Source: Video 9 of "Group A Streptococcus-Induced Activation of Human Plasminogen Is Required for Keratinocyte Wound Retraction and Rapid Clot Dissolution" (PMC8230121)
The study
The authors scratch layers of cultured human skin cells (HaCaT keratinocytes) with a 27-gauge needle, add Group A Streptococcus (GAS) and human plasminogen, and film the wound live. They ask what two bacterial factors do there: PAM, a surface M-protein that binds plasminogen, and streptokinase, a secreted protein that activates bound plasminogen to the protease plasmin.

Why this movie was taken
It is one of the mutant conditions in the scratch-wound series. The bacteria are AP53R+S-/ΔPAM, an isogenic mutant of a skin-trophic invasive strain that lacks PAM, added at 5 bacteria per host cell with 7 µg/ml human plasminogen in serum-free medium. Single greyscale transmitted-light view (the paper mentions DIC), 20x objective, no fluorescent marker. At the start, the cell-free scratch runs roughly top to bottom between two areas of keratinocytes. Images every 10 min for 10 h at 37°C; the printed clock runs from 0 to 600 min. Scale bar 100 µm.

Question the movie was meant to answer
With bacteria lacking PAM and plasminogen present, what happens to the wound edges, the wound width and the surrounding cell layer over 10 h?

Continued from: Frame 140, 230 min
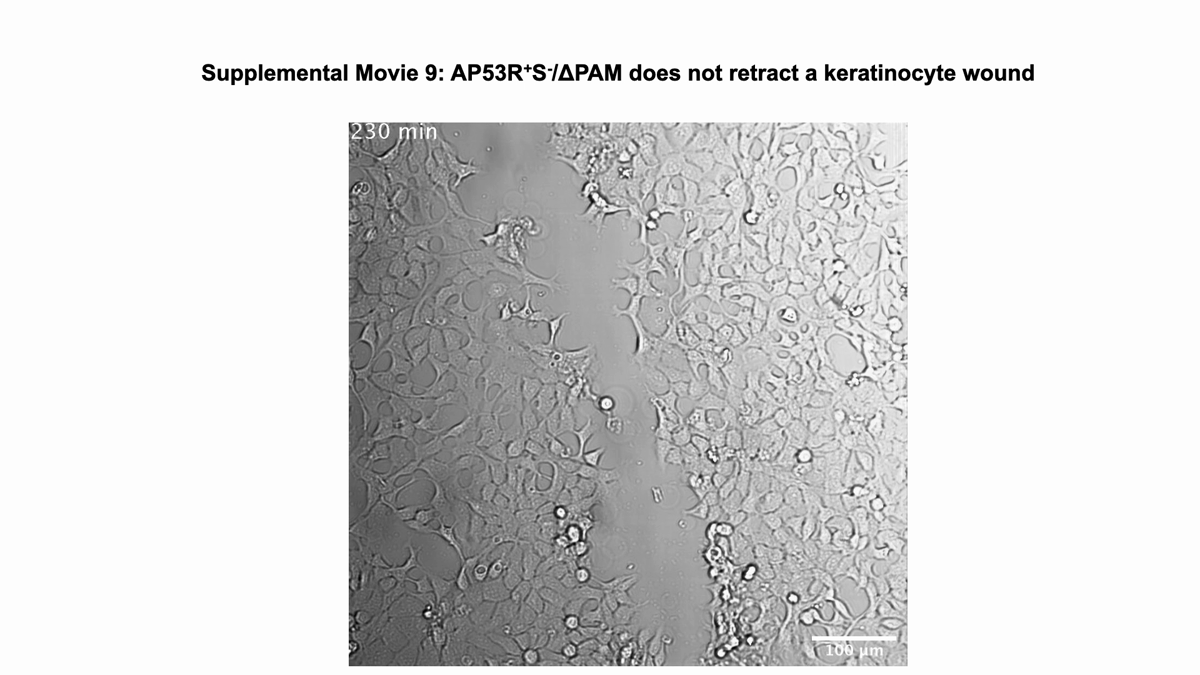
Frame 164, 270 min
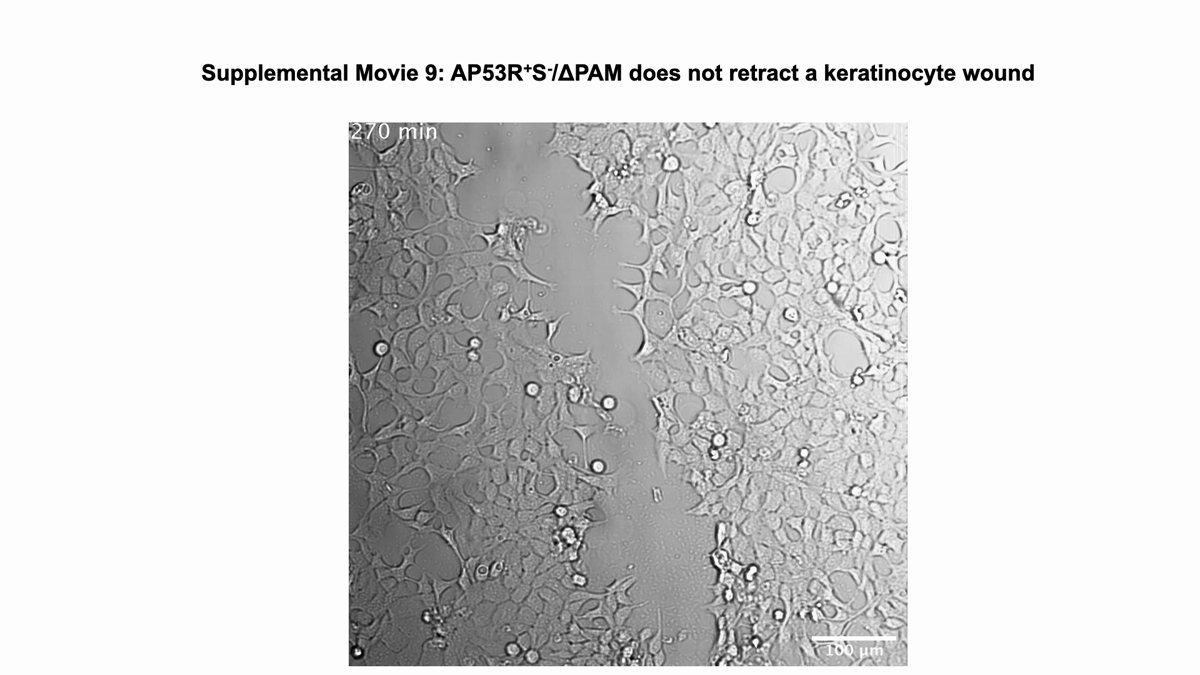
The keratinocytes are still dividing, but the sheet keeps loosening, with tension now opening spaces between cells that mostly stay anchored. The upper right margin pair re-spreads by about 250 minutes. The long-rounded cell deeper in the right sheet and a newly rounded cell in the left sheet both become pairs by 270, which fits mitosis. Several more cells round up in both sheets around 260 to 270; these could be early mitoses or detaching cells.

Along the upper right margin, the arcs between pointed strands deepen, and a clear opening forms just behind the right edge at mid-wound. Below it on the opposite margin, a spread, pointed cell collapses into a ball, while the earlier ball on the left strand stays single and in place. Actomyosin is probably pulling against weakened adhesions.

The lower gap widens by nearly 20 µm, to about 155 µm, as both of its edges draw back, though mid-wound stays narrow. The margins are therefore retreating slowly and unevenly rather than peeling as a sheet. Fine specks now dot the lower floor, perhaps multiplying bacteria.

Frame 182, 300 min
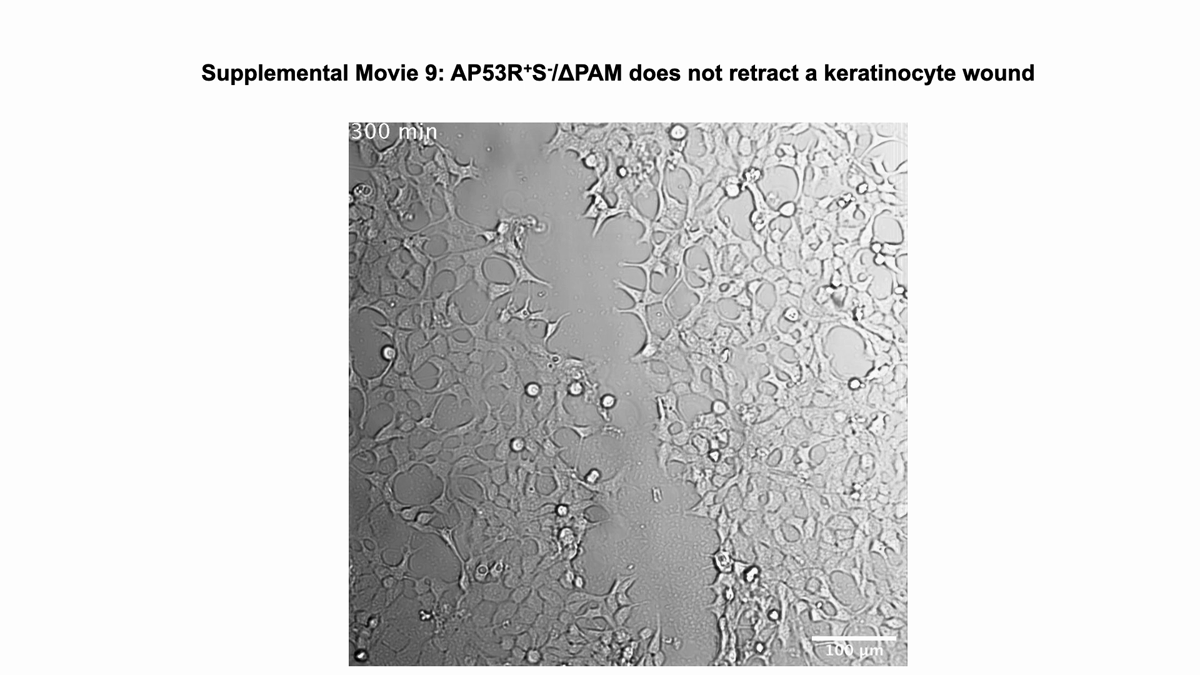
The keratinocytes are losing cohesion faster inside the sheets than at the wound edge, as tension gathers cells into cords around cell-free holes. In the upper right sheet, one hole widens and a second opens beside it by 290 minutes, leaving a narrow cord of cells, some rounded or blebbing. In the lower left sheet, an opening that had been crossed by a fine strand clears and enlarges to about 1,500 µm², and a smaller one forms behind the upper left margin. Contractility is probably pulling against weakened junctions and matrix contacts; plasmin formed without PAM, other bacterial products or serum-free stress all remain possible.

Division continues: a round cell in the right sheet becomes a pair by 290 minutes and flattens by 300. The cell that collapsed beside the lower left gap now looks two-lobed, so that rounding was probably mitosis rather than detachment.

The pointed anchors on the upper right margin hold, and the lower gap widens by only several micrometres. Specks on its lower floor look denser, consistent with bacterial growth but unproven here.

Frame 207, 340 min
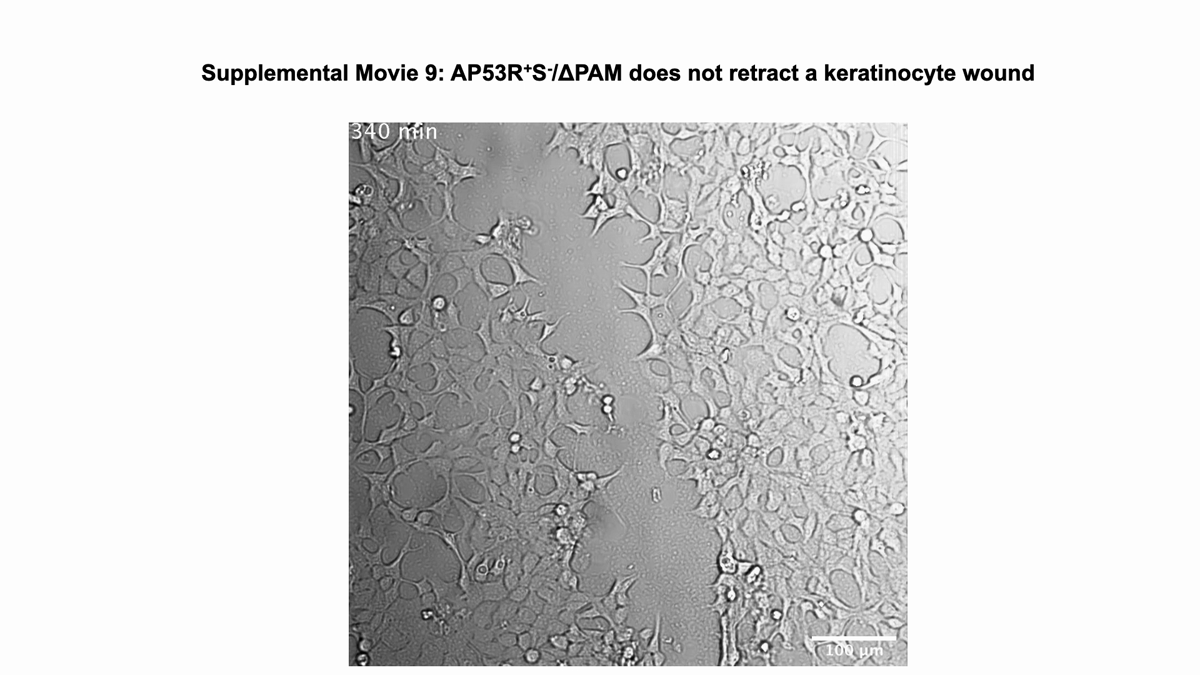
The keratinocytes complete a burst of divisions while the sheet keeps loosening unevenly, so much of the recent rounding was preparation for mitosis rather than loss of adhesion. On the left mid-wound strand, three round cells become pairs by 320 minutes. Two pairs have largely flattened by 340, while the one nearest the gap stays compact. A cell just below becomes a pair by 340, and the two-lobed cell further down separates by 310, then grows pointed extensions. This settles my earlier doubt about the ball on that strand in favour of division. In the right sheet, two more round cells give pairs by 340, while new ones round up.

The far right and lower left holes enlarge only slightly, but the upper right hole grows by nearly half, and the pointed anchors still hold the upper right margin. The lower gap widens slowly, by just under 10 µm, so the edges creep back without a sudden release. Specks now spread up most of its floor, probably multiplying bacteria; if so, growing numbers without PAM have not yet freed the margins as a whole.

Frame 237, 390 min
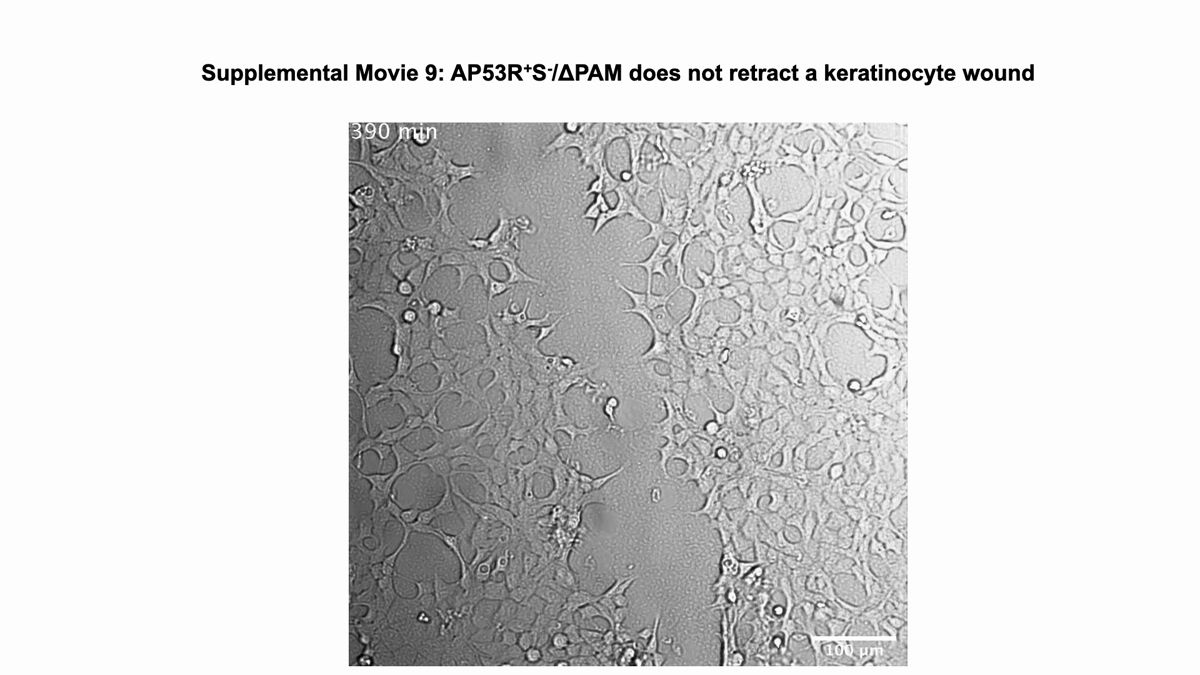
The keratinocytes finish part of their mitotic burst and regain attachment, while tension keeps opening both sheets. In the right sheet, a cluster of round cells deeper in flattens by about 360 minutes, and the two bright balls farther up lose their roundness by 380 to 390. Such quick re-spreading means integrin adhesion still works. Two of the round cells behind the mid-wound margin, however, stay round throughout, so their fate is open. On the left strand, the compact pair nearest the gap draws out a tail, and new round cells appear behind the upper left margin, probably entering mitosis.

The lower left holes become rounder and bordered by taut cords, spaces behind the upper left margin widen, and the upper right hole grows by about half. The clump on the lower left margin turns granular, perhaps from blebbing, dying cells, and the edge beside it draws back.

Specks now cover much of the gap floor, consistent with bacterial growth. The pointed anchors on the right margin hold, but the lower gap widens by about 12 µm, so any bacterial or serum-free stress loosens cell contacts and lets the edges slip slowly without freeing them.

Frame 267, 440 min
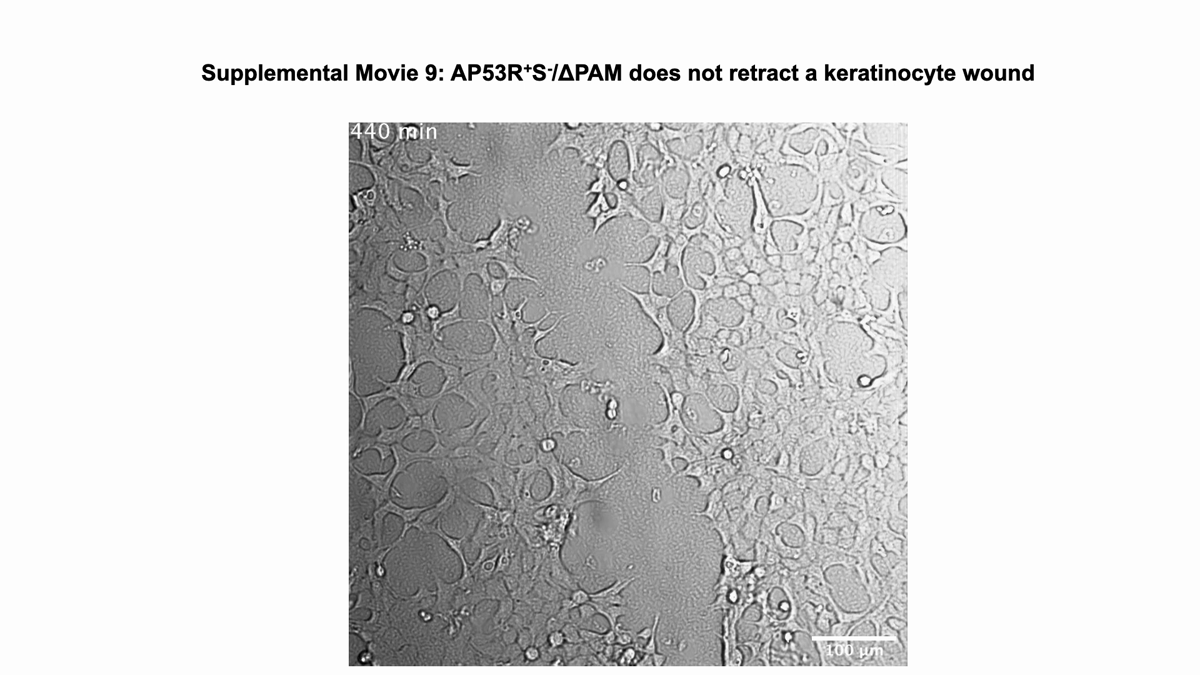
The keratinocytes keep dividing and re-spreading while the sheet's mesh coarsens on both sides of the wound. Behind the right margin at mid-wound, a round cell becomes a pair at 400 minutes and flattens by about 420. One of three round cells behind the upper left margin becomes two at 420 and loses its roundness by 430. Integrin attachment therefore still recovers after rounding.

Along the upper right margin, cells stretch into thinner, straighter cords as the spaces behind them lengthen, and the lower left margin hollows into a smooth arc. Contractility is probably still pulling against weakened contacts. The right margin's main points stay anchored, but the lower gap widens by another 12 µm, nearly all of it from retreat of the left edge.

Other cells stay round for most of the interval, including one at the left margin since 400, so detachment remains possible. The pair nearest the gap is compact again without its tail, so its re-spreading did not last; the left edge has drawn away from it, leaving it isolated. A blebbing body appears in the right sheet at 440, probably a dying cell. Specks become dense on the upper gap floor as well.

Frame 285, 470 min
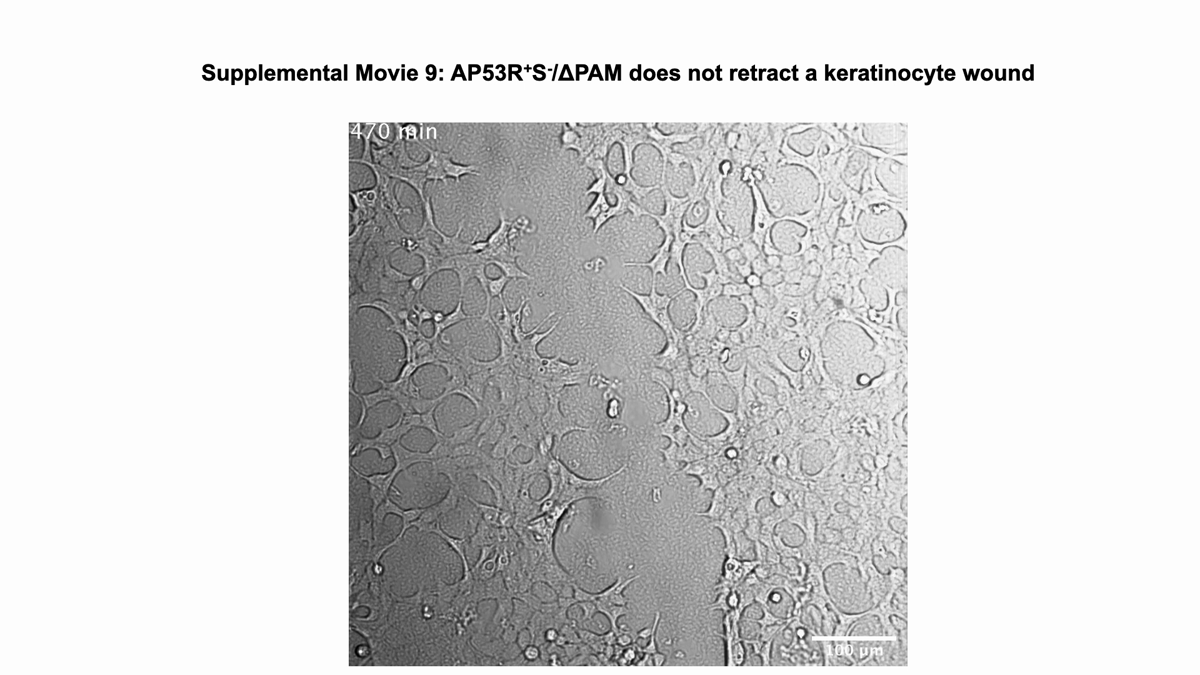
The keratinocytes finish several pending divisions and re-spread within about 20 minutes, so integrin adhesion still recovers after nearly eight hours. The cell at the left margin that had stayed round since 400 minutes becomes a pair at 450 and has lost its bright rounding by 470, which resolves my doubt about detachment in favour of mitosis. Behind the upper left margin, two round cells become a row of smaller balls by 460, then begin to flatten. In the right sheet, other cells stay round and a few new ones brighten, their fate still unclear.

Tension keeps shaping the left sheet, where the holes look rounder and their bordering cords smoother. The granular clump on the lower left margin thins beside a taut, concave edge that recedes by about 7 µm, probably as contractility pulls on its weakened contacts, so the lower gap now spans about 200 µm. The right margin's points stay anchored. The speckled floor shows no clear further change, so probable bacterial growth has brought slow retreat at the edge but no sudden release.

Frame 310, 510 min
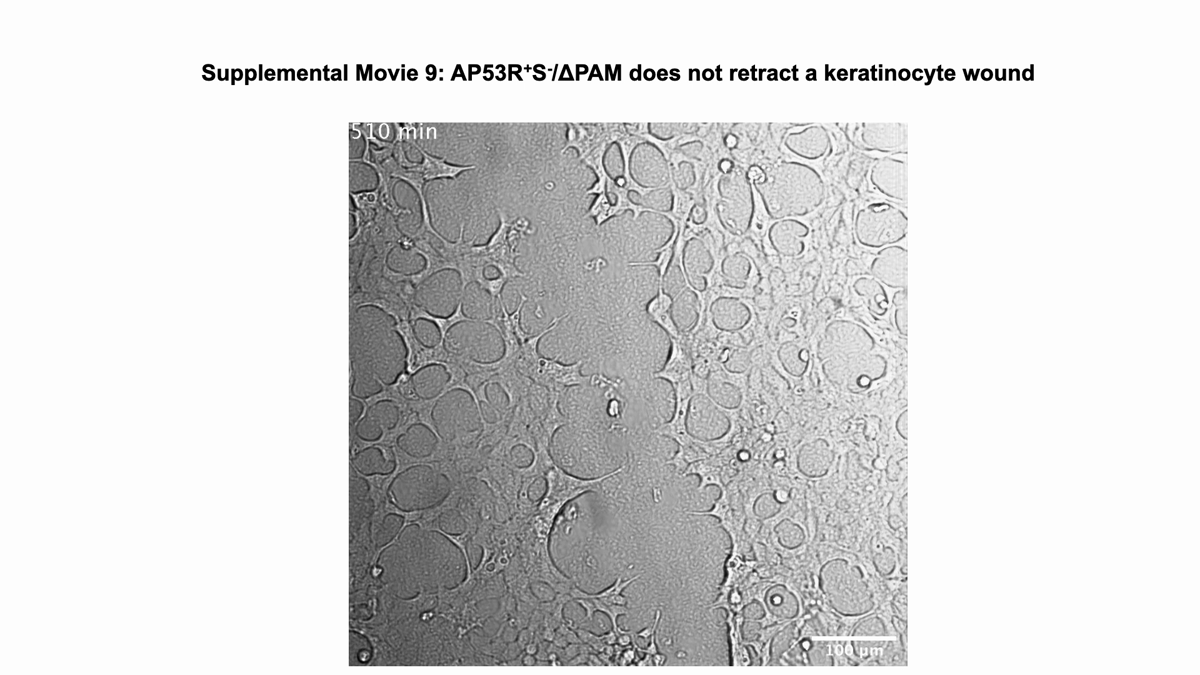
A prominent margin anchor gives way, while the keratinocyte sheet around it stays attached. On the right edge just above mid-wound, a cell that had kept a point reaching into the gap through 500 minutes draws it in and becomes a swollen, rounded body by 510. Such abrupt loss suggests that integrin contacts at its tip failed under actomyosin tension, although rounding for mitosis is possible. The gap widens most suddenly there, while the lower gap continues its slow widening, by roughly 9 µm as both edges recede.

Behind this edge, a round cell becomes a pair at 480 minutes and flattens by 490. Nearby, rounded openings become clearer in formerly packed sheet, so loosening spreads even as divided cells re-spread. A blebbing cell higher up condenses into a granular ball, probably dying. Across the wound, the lower left granular clump thins further beside its taut arc. Without PAM, edge failure remains piecemeal, with no coordinated retraction.

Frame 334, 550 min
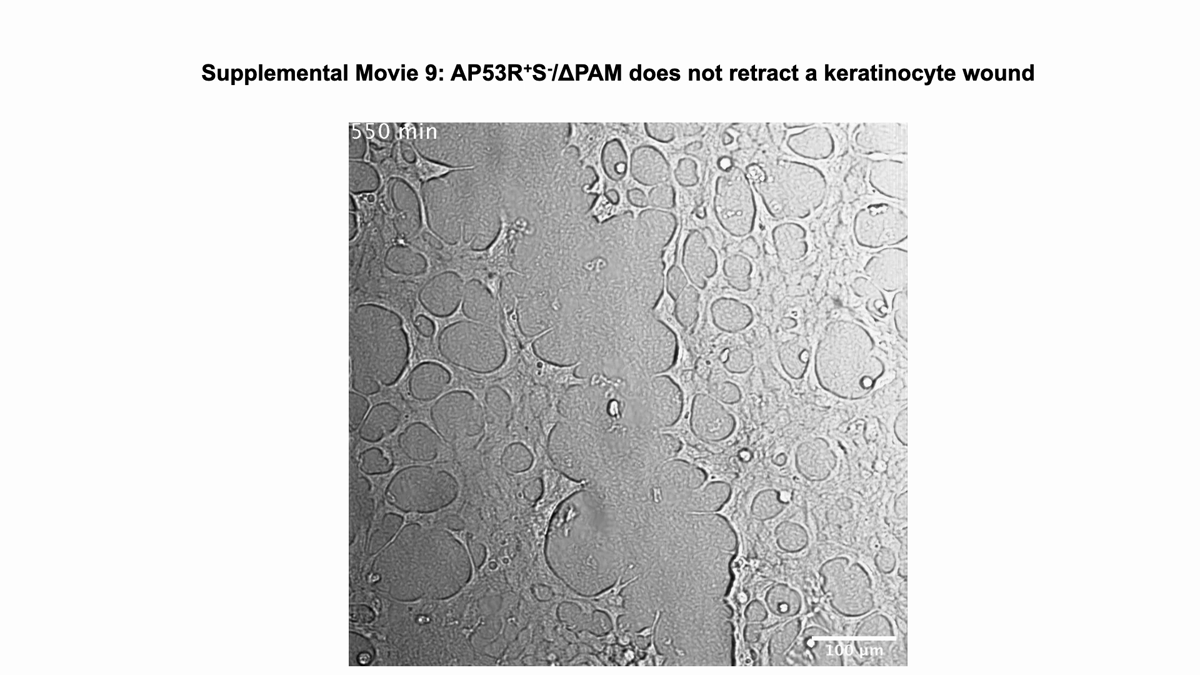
Two more slender contacts reaching into the gap give way, yet the keratinocytes that lose them stay attached and pull tight along the margin. On the upper right edge, a thin process persists to 520 minutes and is gone by 530, leaving a straighter cord. On the left margin below mid-wound, a long pointed process holds through 540 and has shortened sharply by 550. Such sudden loss suggests tip adhesions failing under actomyosin tension.

The swollen cell from 510 minutes does not come free: it narrows by 540 and becomes a pointed spindle within the edge cord by 550, without visible division. That rounding was therefore probably temporary release and re-attachment, not mitosis or lasting detachment.

In the right sheet, a cluster of round cells flattens, probably after division, while the large far-right hole widens and rounds up. The lower gap keeps widening by several micrometres, mostly because the right edge slips back, so without PAM the sheet remodels around holes and its margins recede slowly rather than retracting as a whole.

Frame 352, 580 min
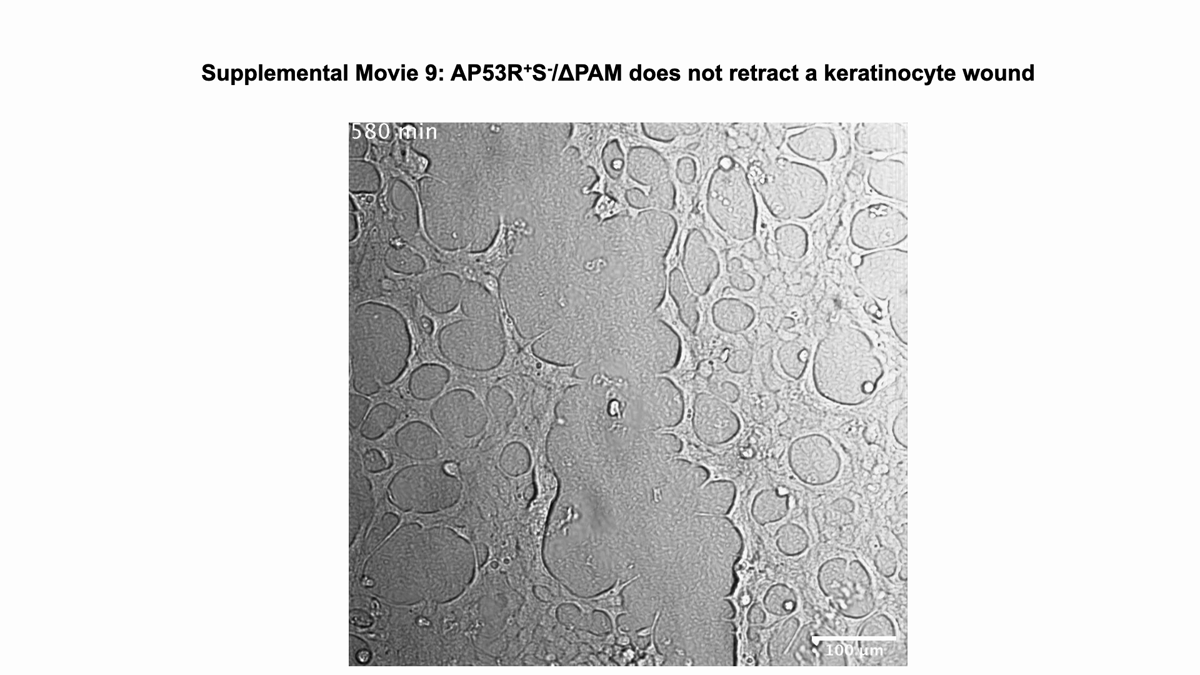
The left margin loses two more anchors, and the keratinocytes that lose them contract into the edge instead of coming off the dish. Below mid-wound, the shortened point from 550 minutes is gone by 560; its cells bunch into a thickened, refractile bulge, then flatten into a taut cord by 580, so two small arcs become one long one. Near the top, a pointed cell reaching into the gap pulls in by 570 and becomes a compact clump. Actomyosin tension is probably shifting from failed tip adhesions to neighbours that still hold. The gap widens at these sites, and the lower right edge also slips back by several micrometres even though the points facing mid-wound stay put.

In the right sheet, a round cell becomes a touching pair by 560, probably dividing. Beaded, bubbling bodies lie over the lower right hole by 570; similar out-of-focus beads already sat beside it at 550, so they may be loose blebs or fragments that shifted rather than a newly dying cell. Loss without PAM thus remains piecemeal, with no separation of the whole sheet, although both edges are giving ground.

